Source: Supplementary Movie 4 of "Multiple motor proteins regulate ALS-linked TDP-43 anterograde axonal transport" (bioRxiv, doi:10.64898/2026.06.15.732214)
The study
The authors grow neurons from human H9 embryonic stem cells, express GFP-tagged proteins in them, and film and track particles in axons. They compare TDP-43, an RNA-binding protein linked to ALS, with three well-known axonal cargoes: Rab5, synaptophysin and APP (amyloid precursor protein).

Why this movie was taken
It is the example for APP, one of the reference cargoes. Neurons at 40 days in vitro were transfected 48 h earlier with a plasmid for APP tagged with GFP at its C-terminus. One panel shows GFP signal in a projection; the colours appear to be an intensity scale (dark blue low, yellow high). Analysed projections were confirmed as axons by staining for pNFH after filming. The authors oriented axons with the cell body to the left and the terminal to the right. Confocal, 63X objective, 4 frames per second for 60 s (240 frames). The red scale bar is probably 10 µm, going by the file name.

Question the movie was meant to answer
Do APP-GFP particles move along the axon, and if so in which direction and how steadily?

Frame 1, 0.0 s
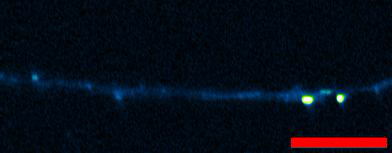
This is a stretch of human axon, about 40 µm long if the bar is 10 µm, carrying APP-GFP. APP is a single-pass membrane protein, so it travels in membrane-bound carriers. From other work, vesicles leaving the Golgi are pulled toward the terminal mainly by kinesin-1 along axonal microtubules, whose plus ends point away from the cell body, while dynein brings endosomes and degradative organelles back. The GFP sits on APP's cytosolic tail, so it reports full-length APP and also tail fragments left after secretase cleavage. The movie tests whether these carriers move, which way, and how steadily, as a reference for TDP-43.

At the start, APP is unevenly distributed. Two compartments toward the terminal, about 1 µm across and 3–4 µm apart, hold far more APP-GFP than anything else and sit slightly to one side of the shaft. They are probably endolysosomes or vesicle clusters, perhaps enlarged by overexpression. Between them lies a dimmer, elongated carrier, either tubular or smeared by movement during the exposure. A small punctum near the cell-body end could be a single vesicle. The faint continuous signal along the shaft, including the close-up, probably combines plasma-membrane APP with unresolved vesicles. One frame cannot show which carriers are engaged with motors.

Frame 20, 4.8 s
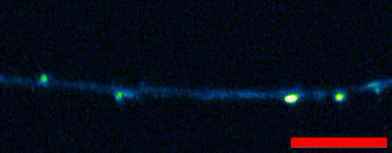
APP carriers in this axon move both ways at once, each with its own motor activity. The elongated carrier first inches toward the terminal, appears to slip back about 1.5 µm, then passes the smaller bright compartment and runs forward at roughly 2–3 µm/s before slowing near a faint spot farther along. That speed fits kinesin-1-driven transport of APP; the early reversal suggests brief dynein engagement, although a swap between two similar carriers is possible. Its persistent elongated shape favours a tubule over motion smear alone.

The larger bright compartment moves about 1.7 µm toward the cell body, mostly between 1 and 2.5 s, then creeps. This suits a dynein-driven endolysosome but does not identify it. Its neighbour stays put, perhaps tethered or without productive motors.

Nearer the cell body, the punctum advances almost 1 µm, and faint carriers appear to reach the small side bulge as it brightens. Some brightening may reflect focus, since the stationary compartment dims meanwhile.

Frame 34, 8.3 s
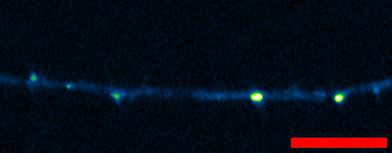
Dynein-type transport now dominates the APP-richest compartment. It has left its earlier creep for a sustained run of about 3.5 µm toward the cell body at roughly 0.8–1.4 µm/s, with no visible reversal. That persistence fits a team of dyneins on a large endolysosome-like organelle, though its identity is still unproven. Its departure uncovers a faint, fixed bulge of the shaft, perhaps a small varicosity where it had lingered.

Anterograde traffic continues on the same stretch. The elongated carrier resumes its run and leaves toward the terminal by about 6 s, so its slowing was only a pause. A small, dim carrier then enters from the cell-body side and covers about 6.5 µm at nearly 3 µm/s, as expected for a kinesin-1-driven vesicle. It passes the proximal punctum without stopping, while that punctum drifts back about 1 µm, undoing its earlier advance; this suggests weak or alternating motor engagement.

The smaller bright compartment remains parked, so stalling is specific to that organelle, not to the axon.

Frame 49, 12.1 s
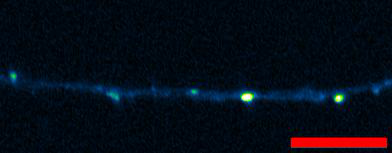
The APP-richest compartment now reverses repeatedly, as expected if opposing motors act on one organelle. It slips about 0.7 µm toward the cell body, returns almost as far between 9 and 10 s, then moves back about 0.9 µm and slows to a crawl. Its parked neighbour does not move, so this is not axon drift. Dynein probably still prevails over kinesin on the same membrane, although elastic recoil from a tether could also give so brief a forward step.

The proximal punctum's drift has become a sustained retrograde run of about 2 µm at roughly 0.6 µm/s. Meanwhile the small carrier apparently passes the side bulge and nears the large compartment, covering about 13 µm at roughly 3.4 µm/s, though a swap with another faint carrier near the bulge is possible.

At the terminal end, an elongated carrier enters, reverses within about 1 µm and leaves by 11.5 s; it may be the one that exited earlier. The shaft bulge I called fixed shifts distally by about 1 µm and flattens, so it is probably not a stable varicosity.

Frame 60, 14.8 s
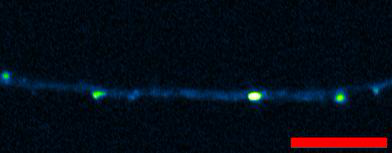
Motors have now engaged the proximal side bulge, which is therefore a mobile APP-containing organelle rather than a fixed feature of the shaft, as I had implied. Its APP-GFP signal changes from dim and oblique to compact and bright, probably as it rotates or enters focus. It then moves about 1.7 µm toward the cell body, accelerating from roughly 0.4 to 0.8 µm/s. The short tail trailing on its terminal side by 14.3 s suggests membrane stretched by dynein pulling at the front, although a second carrier could lie behind it. The proximal punctum also moves about 0.7 µm back.

The APP-richest compartment switches the other way: it stalls until 13.6 s, then creeps about 0.8 µm toward the terminal, while its neighbour barely shifts, so kinesin is probably prevailing for now. The small carrier reaches it at roughly 3 µm/s just before this reversal and becomes unresolvable. A faint spot beyond it by 14.3 s may be that carrier passing through, so neither fusion nor a causal link is established.

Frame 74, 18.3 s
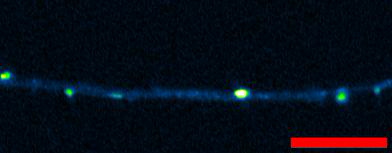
The side-bulge organelle is now in a persistent dynein-type run: it covers about 3 µm toward the cell body at about 0.5–1.1 µm/s without reversing. What I read as its trailing tail separates by 15.3 s and then moves the other way, about 1.5 µm toward the terminal, stretching as it goes. Stretched membrane alone is therefore too simple: either opposing motors split one organelle, or two overlapping carriers parted. Fission is possible but unproven.

The APP-richest compartment's anterograde creep dies out by 16.1 s. It then moves back about 1.4 µm, starting near 1.5 µm/s and slowing, so dynein probably regains control after a tug-of-war. During this run it shifts about 0.4 µm across the shaft, from the lower to the upper edge, so it may have changed microtubule or rolled around its track. Beyond it, the faint spot seen leaving at 14.3 s runs over 5 µm toward the terminal at nearly 2 µm/s on average, slowing below 1 µm/s around 15.3–16.3 s, and reaches the parked compartment by about 18 s. This continuous path makes passage of the small carrier likelier than fusion.

The proximal punctum's run has stopped; its late brightening and elongation may mean a second carrier overlaps it. The parked compartment stays put.

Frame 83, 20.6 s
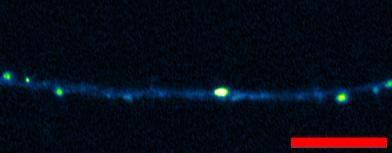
Two APP carriers driven in opposite directions now pass each other, so this axon carries both streams on one stretch without obvious interference. A faint, small carrier runs about 5.5 µm toward the terminal at roughly 2.7 µm/s, as expected for kinesin-1, and slips past the APP-richest compartment between 19.8 and 20.6 s. A faint spot reappears beyond it, so passage is likelier than fusion, probably on a different microtubule. The compartment keeps moving back, about 2 µm in all: slowly at first, near 1.7 µm/s around 19.1–19.6 s, then about 0.8 µm/s. Its fastest phase precedes the encounter, so the passing carrier did not trigger it.

At the proximal punctum, a second carrier did overlap it, as suspected: it separates by 19.6 s and heads toward the terminal at about 1.5 µm/s, leaving the punctum stalled.

The side-bulge organelle continues back about 1 µm, while its former "tail" advances about 1.3 µm, dimming and spreading. The parked compartment stays put.

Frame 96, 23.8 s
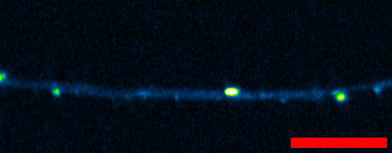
Motor control reverses on two organelles. The APP-richest compartment creeps back about 0.7 µm until 22.1 s, then runs about 1.7 µm toward the terminal at roughly 1 µm/s, so kinesin probably prevails after a long dynein-dominated phase. A small carrier appears beside it at 21.6–22.1 s and continues toward the cell body at about 2 µm/s; it could be passing or splitting off, and its link to the reversal is unknown.

The carrier that left the proximal punctum advances only 0.7 µm, stalls for about a second, then returns at 2–3 µm/s and merges optically with the punctum, so fusion is not established.

Passage of the earlier anterograde carrier gains support: a faint spot beyond the large compartment advances about 5 µm, accelerating from roughly 1 to above 2 µm/s. From the terminal end, another carrier moves back almost 6 µm with two pauses, reaching the still-parked compartment. The side-bulge organelle nearly stops, while its former "tail" keeps advancing at about 0.5 µm/s.

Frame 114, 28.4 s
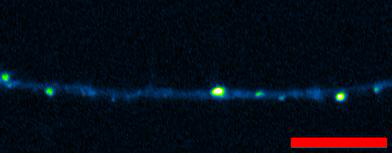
Dynein-type transport now prevails across most of this stretch. The carrier that had reached the parked compartment separates from it, so it was passing or pausing rather than fusing. It runs about 3 µm toward the cell body at 2 µm/s, stops from 25.4 to 26.1 s, then covers almost 5 µm, briefly near 4 µm/s. It brightens and becomes compact on the way, so a focus change or a swap between similar carriers is possible.

The APP-richest compartment's anterograde run ends after another 0.6 µm. It stalls until 26.1 s, then moves back about 2 µm at 0.7–1.3 µm/s, before the small carrier gets close. The stall between directions again suits balanced opposing motors.

Nearer the cell body, a faint carrier at the shaft's lower edge, probably the one last seen beside this compartment, moves back 6–7 µm in uneven steps and stops. The former "tail" reverses at about 25 s and runs back over 5 µm at up to 3 µm/s, slowing around 26.5–27.2 s, so its earlier anterograde drift was only a phase. The two paths meet where it slows, leaving a swap possible. The side-bulge organelle creeps back only 0.6 µm, and the parked compartment stays put.

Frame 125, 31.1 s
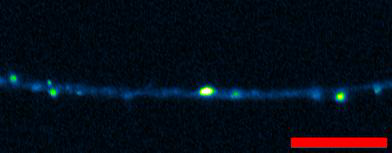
Motor direction is set carrier by carrier. Near the cell body transport turns mainly anterograde: the proximal punctum moves about 0.9 µm toward the terminal, and a faint carrier ahead of it runs over 3 µm at about 3 µm/s, merging optically with the side-bulge organelle at 29.6 s. From the other side the former "tail" keeps running back, another 2.7 µm, and touches the organelle at about 30.4 s.

Between these two contacts the side-bulge organelle reverses, moving about 0.7 µm forward from 29.9 to 30.4 s. A push, a hand-over of motors or coincidence would all fit, so the cause is open. A compact spot then leaves it toward the terminal at 30.6 s; it could be the first carrier passing through or the "tail" turning round. Meanwhile a second small carrier emerges beside the proximal punctum at 30.1 s, speeds up from about 2.5 to 3.5 µm/s, in the kinesin-1 range, and reaches the organelle by 31.1 s, too late to have caused the reversal.

The APP-richest compartment stays dynein-biased, creeping back another 1.2 µm, slower than before. The small carrier behind it stalls and dims; a spot 2.4 µm closer by 30.1 s suggests a fast retrograde burst, or a swap. It then stops, without catching up. The parked compartment stays put.

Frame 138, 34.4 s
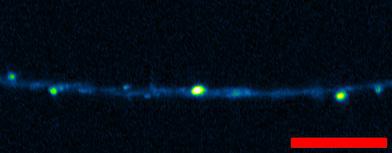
Kinesin-type transport now dominates the small carriers near the cell body, while the larger organelles on the same stretch barely move. The carrier that had reached the side-bulge organelle passes it without stopping and runs almost 8 µm toward the terminal, mostly at 2–3 µm/s with a brief slowing to about 1 µm/s near 32.1–32.6 s. A fainter carrier ahead of it, on the other edge of the shaft, covers about 7 µm with its own hesitation at 31.6–32.1 s. Because the two hesitate at different times, they are probably driven independently, perhaps on separate microtubules, although the fainter one could be confused with another dim carrier nearby.

The APP-richest compartment loses retrograde drive: it creeps back about 0.9 µm, nearly stopping after 33.4 s. Neither small carrier has reached it yet, so they did not block it. The side-bulge organelle, proximal punctum and parked compartment hold position, and the small carrier behind the APP-richest compartment stays stalled, ending more diffuse, possibly from defocus.

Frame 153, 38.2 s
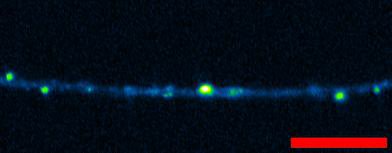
Two small anterograde carriers lose their drive before reaching the APP-richest compartment. The one on the upper edge of the shaft slows from about 3 µm/s to below 1 µm/s by 36.2 s and stops about 3.5 µm short, although a swap with a dim neighbour before 35.1 s is possible. The other hesitates from 35.1 to 36.2 s, then advances roughly 1.5 µm and stops beside it. Stalling at one place suggests a local pause site, perhaps microtubule ends or crowding; their overlap does not establish fusion.

The APP-richest compartment slips back about 0.2 µm, jumps almost 1 µm toward the terminal between 36.2 and 36.9 s, then stalls. Kinesin probably wins briefly, without contact from those carriers. Meanwhile dynein probably re-engages the side-bulge organelle, which moves back about 0.8 µm after 36.9 s.

The pause site does not reflect an axon-wide stop: a faint carrier appears to run about 5 µm toward it at roughly 2.6 µm/s. The parked compartment and the stalled carrier beyond the APP-richest compartment hold position.

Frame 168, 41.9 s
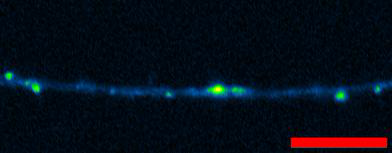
Pausing near the APP-richest compartment proves reversible. A small carrier on the upper edge of the shaft leaves the suspected pause site, covering about 1.6 µm toward the compartment by 39.4 s at roughly 2.3 µm/s. It then becomes unresolvable, but a spot emerges on the terminal side by 41.2 s and reaches the stalled carrier beyond at about 2 µm/s. Kinesin-driven passage is likely, although separation of a carrier already beside the compartment is possible. The lower carrier remains at the pause site, its signal only flickering.

The compartment itself creeps 1.3 µm toward the terminal at 0.3–0.6 µm/s. It starts before the small carrier arrives, so contact is not needed; a modest kinesin advantage over dynein would explain the slow, steady advance.

Nearer the cell body, the side-bulge organelle drifts back 0.9 µm, while a carrier emerges beside the proximal punctum, advances at about 1.6 µm/s and halts next to that organelle. A faint carrier farther along resumes anterograde movement after 40.2 s. The proximal punctum, the parked compartment and a small carrier at the terminal end stay put.

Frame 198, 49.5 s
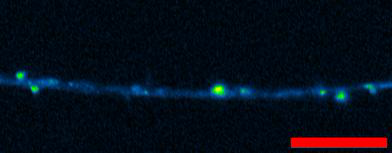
Dynein briefly wins on the APP-richest compartment, but kinesin probably takes it straight back. After stalling, the organelle jumps about 1.6 µm toward the cell body between 44.4 and 45.4 s, then regains almost all of it by 48.2 s at about 0.5 µm/s and stalls again, with no net displacement.

The lower carrier leaves the pause site soon after 42 s, again showing reversible pausing. It resolves into two spots by about 43 s, either separating carriers or a split. The first reaches the APP-richest compartment by 43.9 s. The second meets it head-on at about 45 s, after its jump has begun, and a small spot appears on the terminal side as the compartment clears, so passage is likely. The carrier that reached the stalled one farther on also probably passes: a spot emerges by 44.4 s and heads toward the terminal, slowing from about 2 to 0.9 µm/s and ending 2 µm short of the parked compartment. A dim, elongated carrier apparently goes past that compartment, so it does not block the axon.

Nearer the cell body, the proximal punctum advances 1.2 µm after 45.7 s in uneven steps. Its halted neighbour leaves the side-bulge organelle, which stays put. The carrier at the terminal end creeps back about 0.5 µm.

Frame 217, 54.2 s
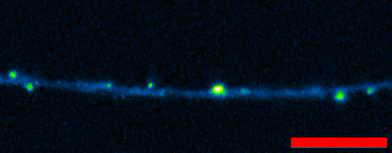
Kinesin-type transport carries APP past organelles that are not moving. The carrier that had slowed short of the parked compartment reaches it by 50.2 s, emerges beyond it at 51.0 s, hesitates near 1 µm/s, then runs at about 2.3 µm/s to the carrier at the terminal end and is gone by 53.5 s. This clear sequence supports passage rather than fusion. The elongated carrier ahead of it also leaves toward the terminal.

Nearer the cell body, an elongated APP carrier advances almost 6 µm, slowing around 51.7–52.7 s. It overtakes a small spot, so it may be a tubule or overlapping vesicles, and its leading point at the end could be either. Behind it, the two bright puncta drift back 0.5–0.8 µm, probably under weak dynein drive.

The APP-richest compartment only jitters, consistent with balanced motors or tethering. A carrier brightens at the shaft's upper edge from 52.7 s and stays there, perhaps at the base of a side protrusion.

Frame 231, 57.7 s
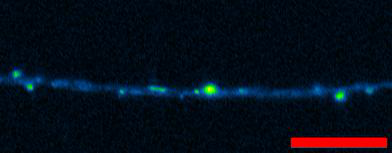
Kinesin-type transport restarts on the carrier waiting at the shaft's upper edge, so its stop was another reversible pause. It barely moves until 55.5 s, accelerates to about 3 µm/s by 56.5 s, then slows to about 1.5 µm/s, covering almost 5 µm in all. On the way it overtakes a faint carrier on the lower edge that creeps in the same direction, perhaps on a separate microtubule. The haze above its starting point persists, supporting a side protrusion there.

The elongated APP carrier now separates from its leading point: the point advances about 1.2 µm and stops, while the carrier moves past it at roughly 1.5 µm/s. Two carriers therefore overlapped earlier. The long one sharpens and brightens, probably entering focus, and its retained length favours a tubule or a train of vesicles.

Dynein probably regains the APP-richest compartment, which moves back about 0.6 µm after 56.5 s, showing that it is not firmly tethered. The small carrier is still over 1 µm away, so contact did not trigger this. The parked compartment stays put.

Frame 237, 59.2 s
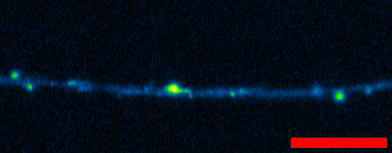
Dynein-type transport now fully engages the APP-richest compartment, whose weak backward drift becomes its fastest run in the movie. It covers about 3.7 µm toward the cell body, accelerating from about 1.7 µm/s to around 2.5 µm/s, so its earlier creeping was not a limit set by size or drag. Kinesin may have disengaged, leaving several dyneins unopposed.

Meanwhile, two APP carriers pass it head-on. The small one overlaps it at 58.0 s, emerges by 58.2 s and continues at about 2.5 µm/s. The elongated carrier advances at 1–2 µm/s, overlaps it at 59.0 s and lies on its terminal side by 59.2 s, still touching. Opposing streams therefore cross without blocking, probably on separate microtubules. Contact did not start the run, which was already under way, although the acceleration coincides with the first encounter.

The parked compartment and proximal puncta barely move. APP transport here is thus bidirectional, with fast runs, reversible pauses and carrier-specific reversals.

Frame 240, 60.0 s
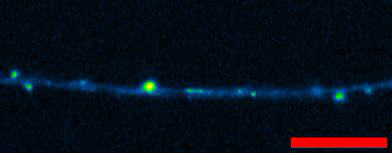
Dynein-type transport carries the APP-richest compartment a further 2.5 µm toward the cell body. It covers over half of that by 59.5 s, as it separates from the elongated carrier, a brief burst near 5 µm/s, then slows to about 2 µm/s. Overlap may exaggerate that peak. Loss of kinesin opposition or release of a transient attachment could explain it. More dyneins need not be involved: retrograde endosomes in other axons span 0.25–5 µm/s, too little slowed by drag for speed to report motor number (PMC4674899).

The elongated carrier separates cleanly, so the touching reported earlier was passage, not fusion. It continues toward the terminal and seems to lengthen as it dims, as a stretching tubule or spreading vesicles would, though its ends are hard to fix. The speck left at its former tip is probably the faint lower-edge carrier that crept forward earlier; it now holds still, so it is paused rather than a fixed side structure.

The small carrier runs 2.2 µm forward at about 3 µm/s, overlapping the stalled carrier at 59.5 s and lying beyond it by 60.0 s. Nearer the cell body, a faint carrier advances about 1.1 µm. The proximal puncta and parked compartment hold position, so direction and pausing remain carrier-specific to the end.

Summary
This human axon moves APP-GFP both ways along one stretch. APP is a membrane protein, so its carriers are vesicles, tubules or endolysosomes. From other work, kinesin-1 drives them toward the terminal and dynein back toward the cell body; no motor is labelled here. Small and elongated carriers run mostly toward the terminal at 2–3 µm/s, with reversible pauses, as at 36–43 s, within the 1–9 µm/s reported for APP-EGFP (PMC3889811). Some return, including two that each cover about 8 µm between 23.8 and 30 s, both with a pause.

The APP-richest compartment travels almost 17 µm toward the cell body overall, but unevenly. It retreats about 12 µm by 36 s despite short reversals, regains 2–3 µm by 44 s, hovers until about 56 s, then retreats almost 7 µm in the last 3 s. This suits several motors competing on one organelle. The side-bulge organelle moves back about 9 µm, mostly before 31 s. The parked compartment stays within a fraction of a micrometre, so the axon itself is not drifting. Carriers cross clearly at 20 s and 58–60 s, and probably at 45 s.

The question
APP-GFP particles do move, and the movie shows this clearly. They move in both directions. Small carriers are mainly anterograde and fairly fast, with pauses, as at 6–8, 31–34 and 50–53 s. The large compartment is net retrograde but unsteady: 0, 14.8 and 31.1 s show its retreat, 49.5 s a slight forward shift, and 60.0 s its late burst. The parked compartment, at the same place in all five frames, shows that some particles hardly move; in other human neurons about 40% of APP particles were stationary (PMC10997842).

The movie answers only partly how steady transport is and which direction dominates. Dim carriers overlap and may swap identity, and this is one axon, filmed for one minute, with overexpressed APP.

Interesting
1. The APP-richest compartment creeps for long periods, then exceeds 2 µm/s (58–60 s). Drag therefore does not set its slow speed; opposing kinesin or transient tethering could. The speed change is certain, its cause is not. With purified motors on vesicles, dynein and kinesin appear to oppose each other during pauses but not to slow runs (PMC10662051), which fits this stall-and-run pattern. Tracking it with LysoTracker or LAMP1 during acute kinesin-1 or dynein inhibition would test this.

2. Small carriers pass stalled and oncoming organelles without lasting delay (50–53 s, 58–60 s), suggesting separate microtubules or lane switching. The large compartment itself moves from one edge of the shaft toward the other during its retreat at 17–18 s. I am confident of passage, but not of the lanes. Super-resolution tracking with labelled microtubules, or correlative electron microscopy, would show the paths.

3. Elongated carriers stay elongated while moving, and one seems to lengthen at 60.0 s. They could be APP transport tubules or trains of vesicles; I moderately favour tubules, but smear and overlap contribute. Faster super-resolution imaging would separate these, and tagging both ends of APP would show whether they carry full-length protein. Low or endogenous expression would check for overexpression effects.

